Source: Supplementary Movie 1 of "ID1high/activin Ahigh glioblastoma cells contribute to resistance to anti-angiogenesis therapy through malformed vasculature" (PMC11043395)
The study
The authors ask how factors released by glioblastoma cells, in particular the cytokine activin A, affect endothelial cells and the response to anti-angiogenesis therapy. They use mouse brain grafts, cultured human endothelial cells (HUVECs), and a 3D microchip in which HUVECs form a network of vessels with lumens.

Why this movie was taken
It is the untreated condition (labelled "Control" in the frames) of a live vascular permeability assay; a companion movie shows a chip with activin A (10 ng/mL). The grey transmitted-light channel (called ESID in the paper) shows the HUVECs and the chip. Red is 500 kDa TRITC-dextran, a fluorescent tracer perfused into the vessel network; it marks where the tracer is, not a cell protein. Single panel, 25 frames. Scale bar 100 µm. The frame interval and total duration are not stated, and no clock is printed.

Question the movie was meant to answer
How is the perfused dextran distributed over time, inside and outside the lumens, in an untreated vessel network?

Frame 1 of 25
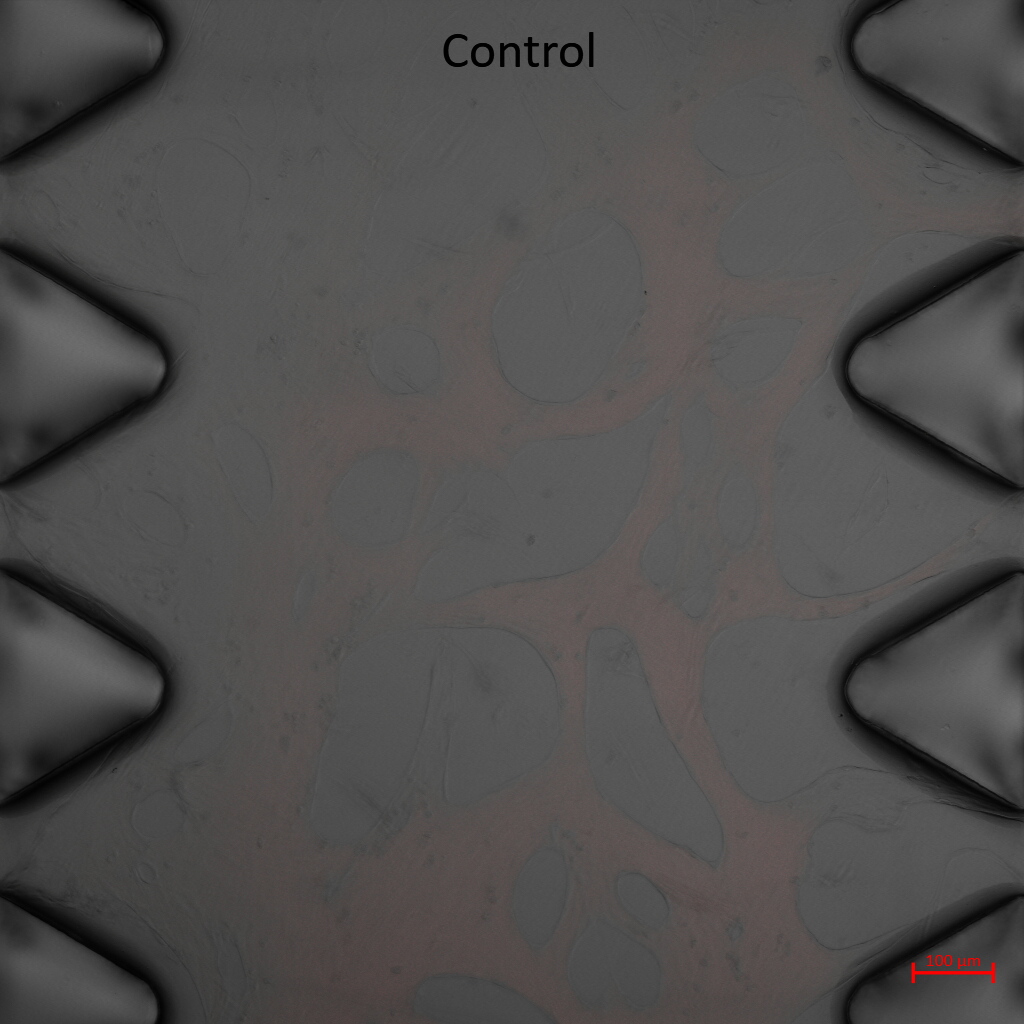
Human endothelial cells (HUVECs) in this chip have joined into a branching network of hollow vessels, spanning the gel between two rows of posts. The gaps between the posts normally connect the gel to flanking medium channels, so fluid can enter open lumens there. The rounded islands enclosed by the vessels are the extravascular matrix. In endothelium generally, VE-cadherin and tight junctions seal neighbouring cells, and a 500 kDa dextran is too large to cross an intact layer readily. It should therefore stay in the lumen unless junctions open, cells die or transcytosis rises. The experiment asks how well this untreated wall holds it, as the baseline for activin A.

Tracer is already inside at the first frame, so the start of perfusion is not captured. TRITC-dextran faintly fills the interconnected branches and stops at the thin endothelial borders, leaving the islands at background. Branches joined to one another share the signal, which shows continuous lumens. One row of posts borders the better-filled branches, and signal in a gap there suggests an opening; I call this the inlet side. Branches along the network's lower edge are equally well filled, so tracer probably also enters from beyond the field. Toward the opposite posts the dextran fades, probably because filling is incomplete or those segments are narrower or poorly connected. The wall looks like a working barrier so far, but one faint frame cannot measure leakage.

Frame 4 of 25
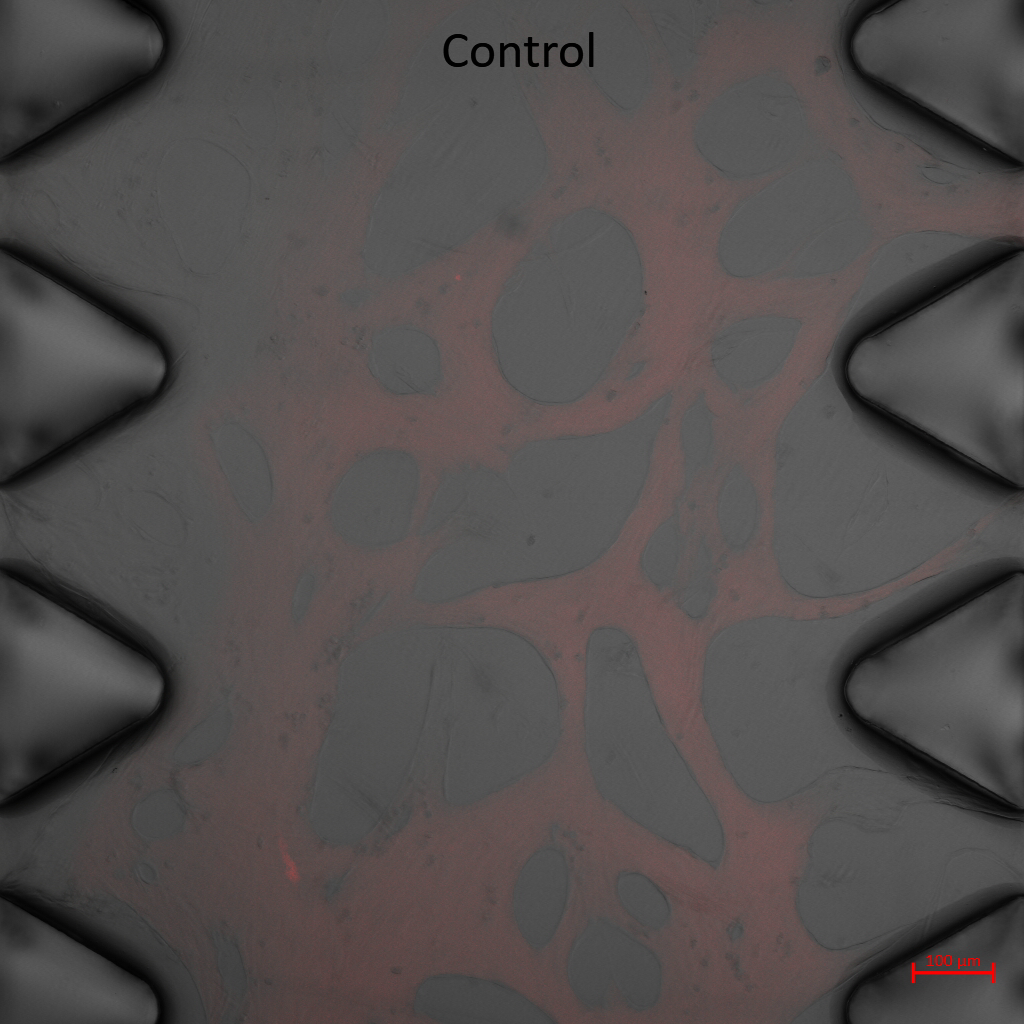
The lumens are still loading with tracer, and the endothelium is holding it in while the gradient across the wall steepens. Dextran rises steadily in branches that already contained it and advances into paler ones, toward the far posts and along the network's upper and lower ends. This supports incomplete filling as the main reason for the earlier fade; those newly filled segments are connected. Inflow probably carries most of it, with diffusion mixing it across the wide branches, but without a frame interval the two cannot be separated. Branches nearest the far posts remain almost unlabelled.

The matrix islands stay close to background with sharp edges, now including several that only the arriving tracer outlines. Vessel shape does not visibly change, so the HUVECs are not retracting. Any leak is too small or slow to see so far. A bright dot and short streak appear only in the latest frame, probably dextran aggregates or labelled debris carried in the lumen rather than leak sites.

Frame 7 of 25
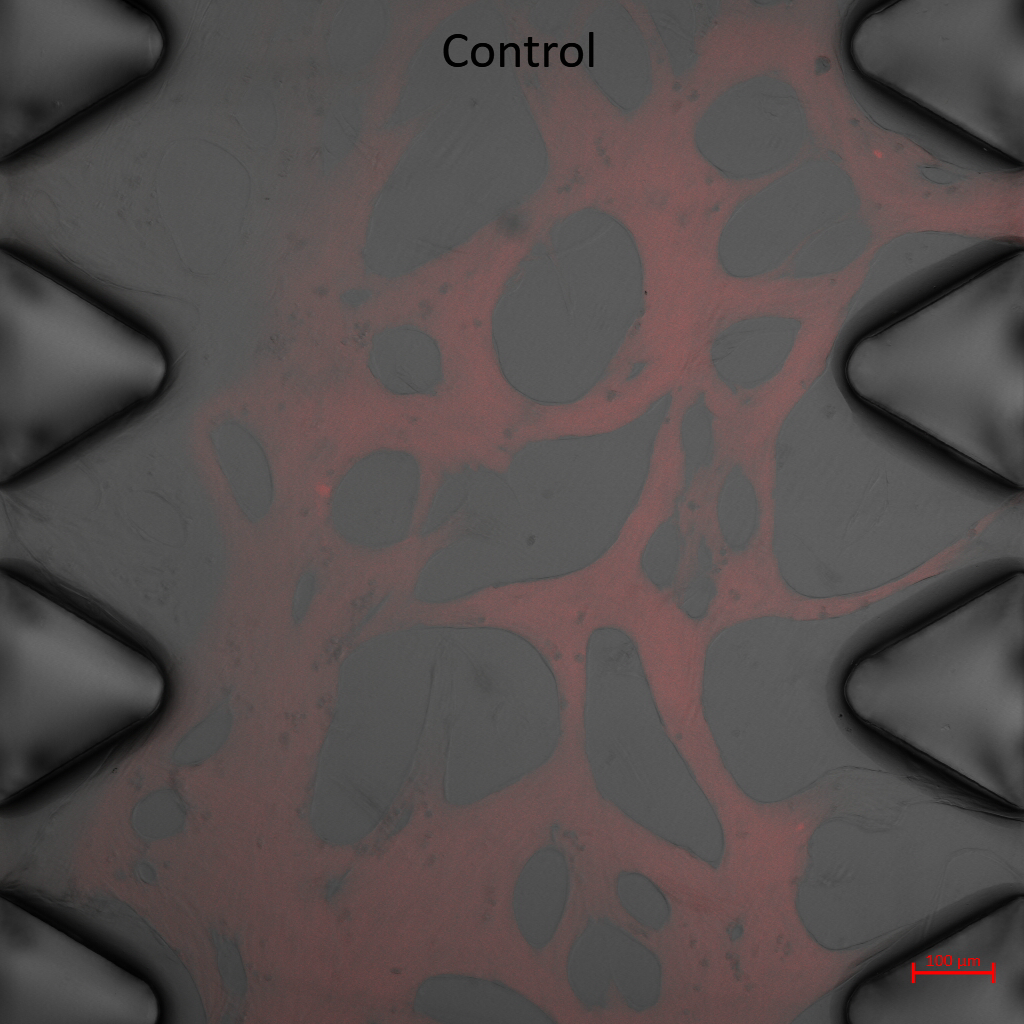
The network keeps loading through its open lumens, and the endothelium still holds the dextran in even as the concentration difference across its wall grows. The tracer rises gradually in every branch already carrying it, without a sudden jump. It also reaches farther along the upper branches and wraps around the elongated island nearest the far posts. Narrow passages between islands now stand out too, probably fine connecting lumens filling from wider neighbours. The upper region near the far posts still fades gradually into unlabelled tissue, so filling remains incomplete there.

The islands stay near background with no visible halo spreading from their borders, and the HUVEC layer keeps its outline. This strengthens the case for a working barrier, though a slow leak could still be hidden. Bright particles linger in branches for a frame or two and then vanish or turn up elsewhere, without leaving a spreading patch. That fits material snagging briefly on the wall and being released into the flow, rather than sites of leakage.

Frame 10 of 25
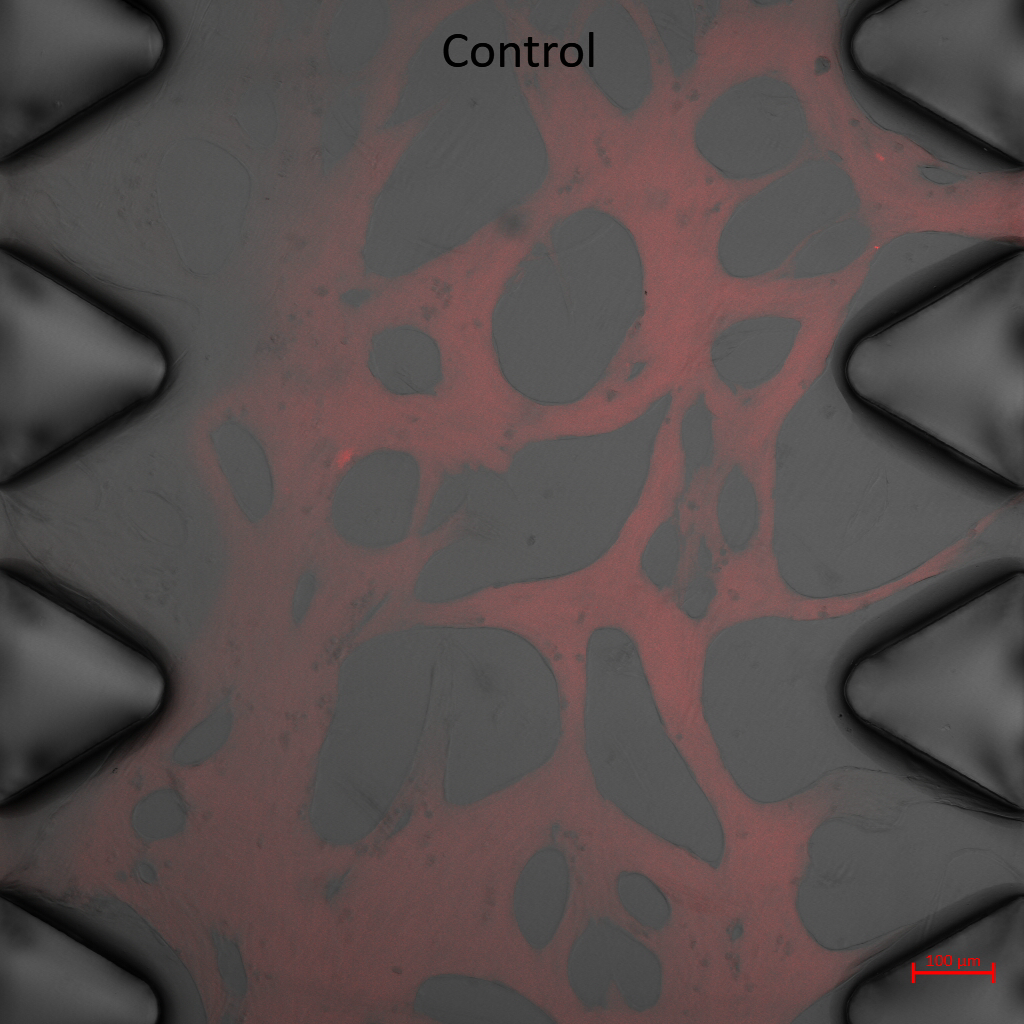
The endothelium still holds the dextran inside while the network goes on filling, more gradually now. The lumens brighten modestly. Tracer also reaches farther into the upper branches and out through the lower opening between the far posts, so it has probably arrived at the far channel. A very faint signal then appears at the channel mouth of the neighbouring middle opening, while the strip of that opening beside the vessel is still almost dark. Dextran may therefore be starting to enter there from the channel rather than across the nearest wall. The islands stay near background with crisp edges and no halo, and the HUVEC layer keeps its shape, so no leak into them is visible.

The fluid inside is not simply running from the inlets to the far posts. A cluster of dark debris, possibly detached cells, drifts roughly 100 µm through a central branch toward the dextran-rich side, against the tracer's overall advance, and a bright aggregate creeps about 50 µm the same way, probably along the wall. Slow local counterflow or recirculation would explain this, so my earlier emphasis on inflow was too strong: diffusion and mixing may contribute substantially. The aggregate also persists throughout the interval, so not all such particles vanish quickly, but it leaves no spreading patch in the neighbouring matrix.

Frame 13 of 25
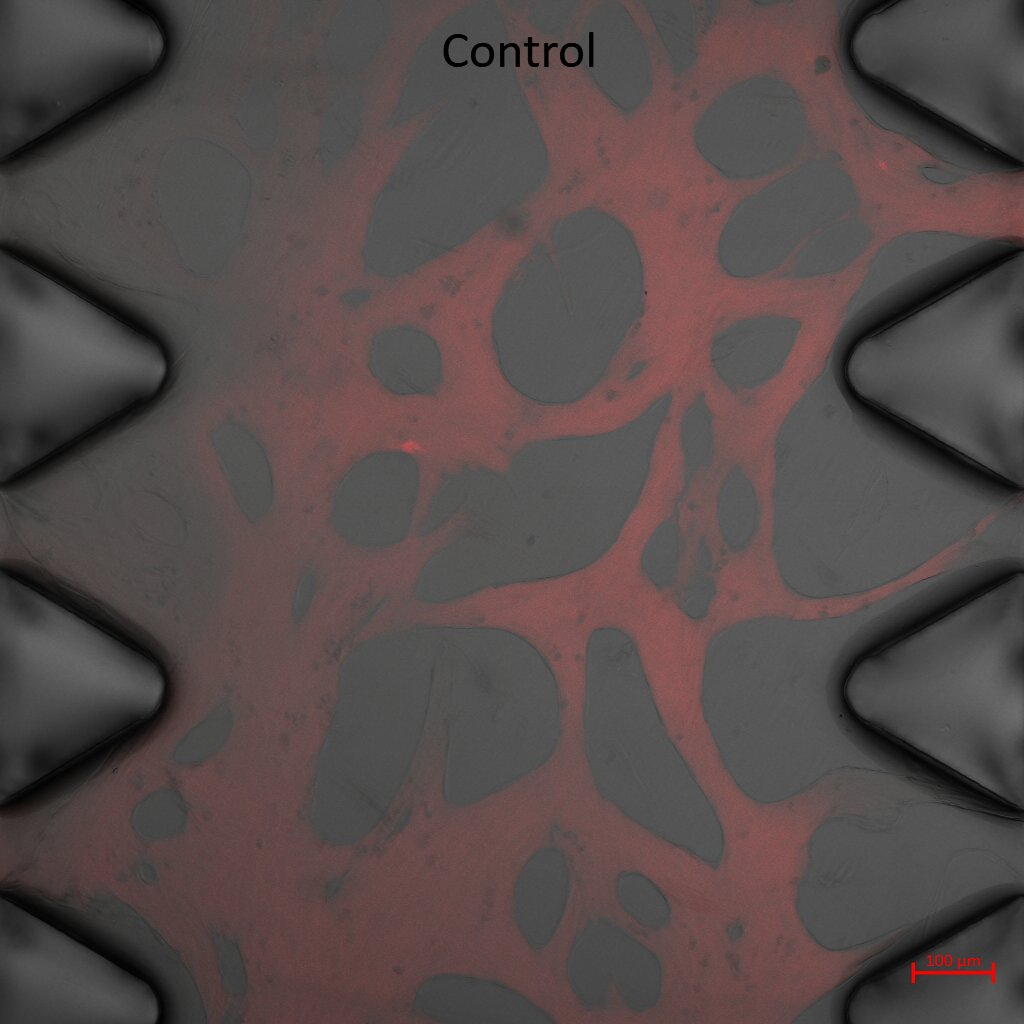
The enclosed islands still exclude the dextran, but tracer is now filling the middle opening between the far posts, outside the sharp edge that marked the labelled vessel. It is strongest at the channel mouth and along the lower post and weakest in the strip beside that edge. This gradient suggests entry mainly from the far channel, which the lower opening already supplies, rather than direct leakage through the nearest vessel wall. The opening may be bare gel or a poorly connected vessel. In comparable chips, tracer can be assumed to travel only in lumens when vessels cover every gap between the posts on the supplied side [PMC5556097].

Lumens near the inlets brighten little, while faint tracer spreads into the upper region by the far posts and outlines a large rounded island. That island's interior stays dark, so this region behaves more like connected lumen.

A fine line entering the top of the large oval island is now easier to see, and one in an island near the inlets, labelled earlier, brightens further. These are probably narrow lumens or sprouts taking up tracer, since the signal stays on the line.

The bright aggregate travels about 80–90 µm along the wall of a round island, still toward the dextran-rich side, while the dark debris cluster almost stalls, perhaps lodged on the wall. Slow local counterflow therefore persists.

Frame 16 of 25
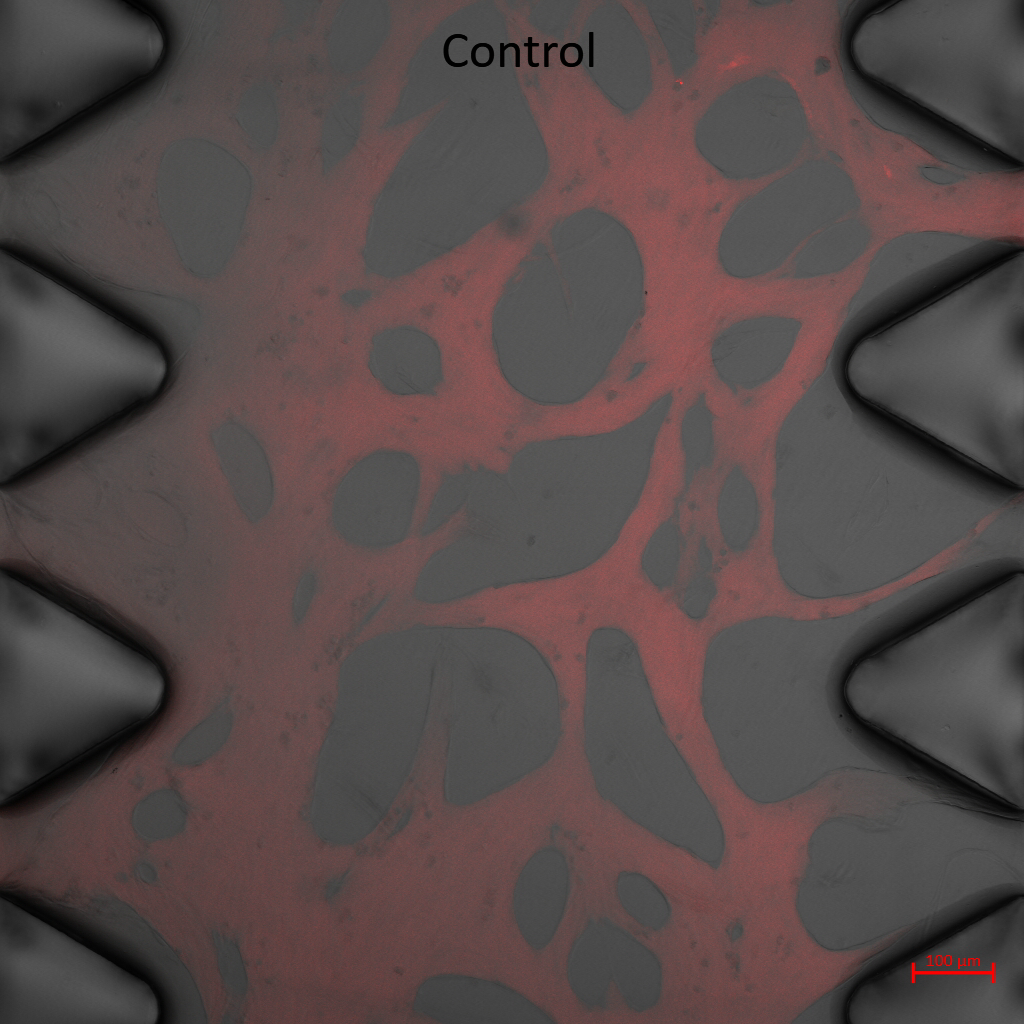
Dextran now begins to appear in extravascular matrix on the far side of the network. The elongated island by the far posts, dark at frame 13, rises slightly and almost evenly across its interior to roughly a sixth of the signal in the neighbouring lumen, and a small island toward the lower far opening shows a weaker rise. Both are surrounded by lumen that filled many frames earlier, so a blurred lumen brightening in step with its neighbours explains this poorly. Slow leakage through the local wall, or tracer passing through the gel above or below the vessels from the middle opening, fits better. That opening roughly doubles in signal and becomes more even.

The upper region near the far posts behaves differently: it gains tracer while its large rounded island stays dark, as does a pocket behind a thin border at the neighbouring post tip. That is what filling of connected lumen should look like. Islands near the inlets, beside the brightest lumens, remain at background, and the fine labelled lines show no spread into the matrix.

The bright aggregate creeps about 20 µm, then jumps roughly 100 µm toward the dextran-rich side, stretches into fragments and is no longer seen there. It has probably come loose from the wall and been swept off by the local counterflow. The dark debris cluster stays put, supporting my guess that it is lodged.

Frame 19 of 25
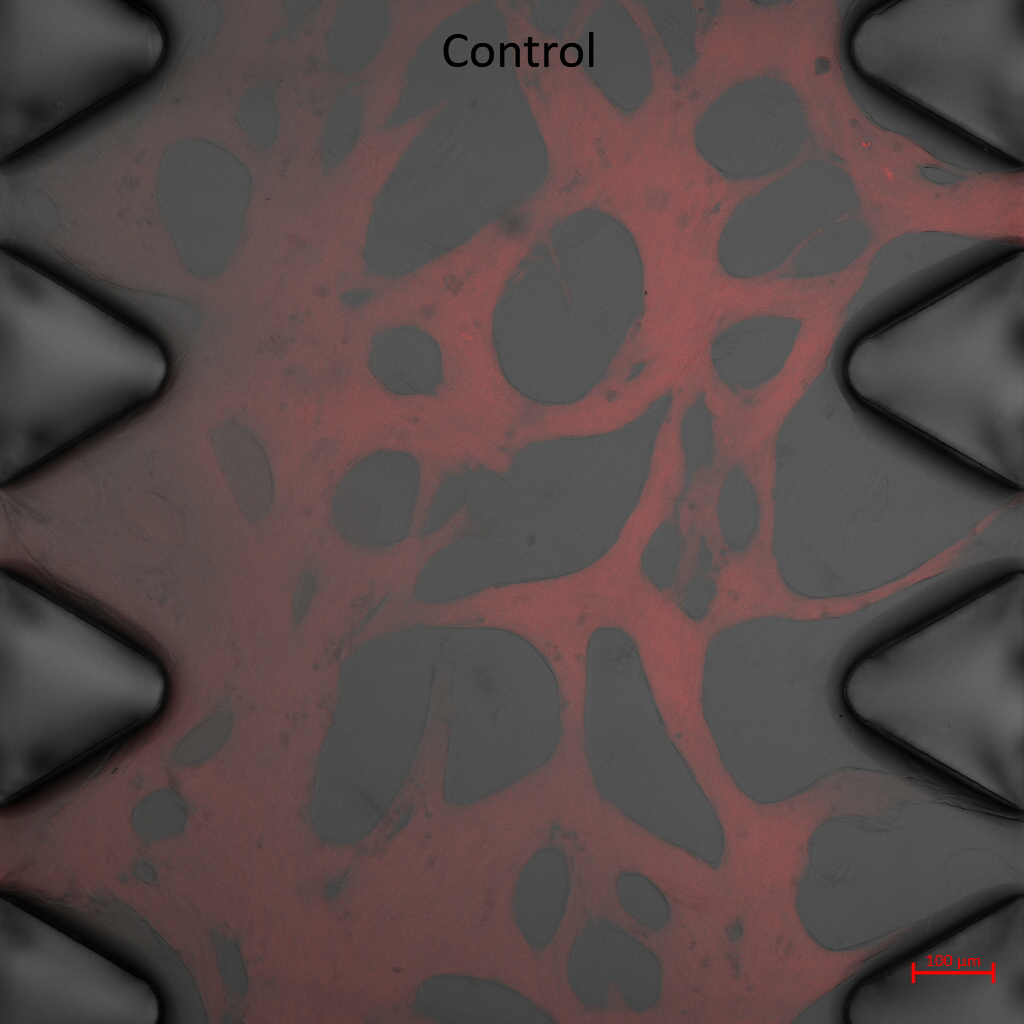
Dextran is now accumulating in a group of matrix islands on the far side while lumens near the inlets hardly change. The elongated island reaches more than a third of the signal in the neighbouring lumen. A narrow island beyond it and the small islands toward the lower far opening rise too. The round island farther in just begins to gain tracer, first in the half that faces the far posts. This order, from the far posts inward, looks like a slow front passing through the extravascular space. It could start at an unlined gel edge or at leaky vessels there; the movie does not show which.

Islands near the inlets stay dark despite the highest lumen concentration and the longest exposure, so the endothelium there is still a good barrier. The upper far region gains more tracer around a large rounded island that remains dark. In the middle opening, a faint rounded outline has similar signal inside and out, so tracer there passes freely around or through it.

The HUVEC borders do not visibly move. The dark debris stays lodged, and a bright aggregate persists near the upper inlet without a spreading patch, while others there have moved on.

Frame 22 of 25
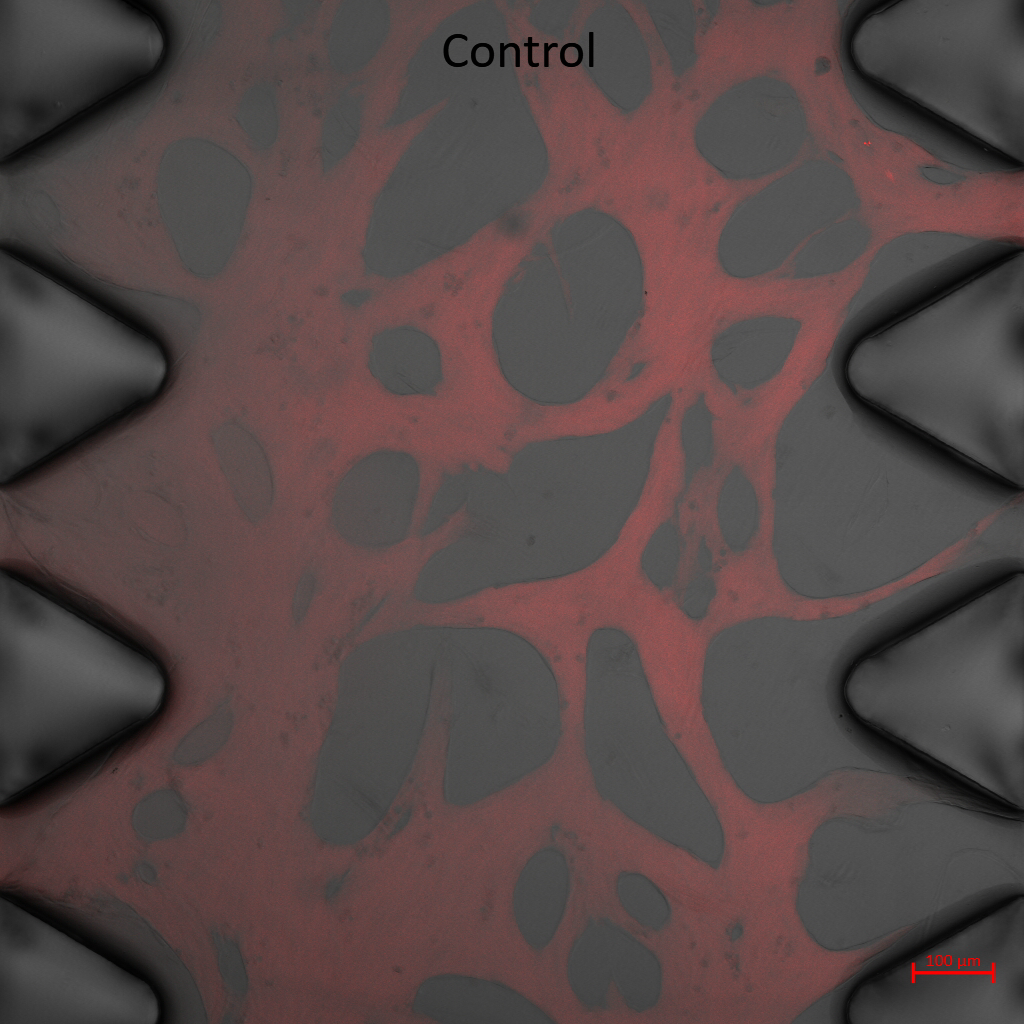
The lumens near the inlets are close to a plateau, and the clearest change is now outside the vessels. The elongated island by the far posts reaches about half the signal of the neighbouring lumen. The round island farther in is clearly raised, about twice as much in its far-facing half as in its other half. A large island below it now gains a faint signal at its far-facing edge, fading over about 100 µm into the matrix. The graded interiors suggest that dextran spreads slowly through matrix from the far side toward the inlets.

An out-of-focus lumen filling in step with its neighbours would not produce this, because the lumens beside these islands were well filled long before the islands rose. Leakage through the far-side walls or passage from the far gel edge around the vessels would. No bright breach or plume marks a single hole.

Islands near the inlets remain dark, which argues against a general loss of junctional sealing. The HUVEC borders do not retract, and the dark debris and the bright particles near the upper inlet remain in place, probably adherent.

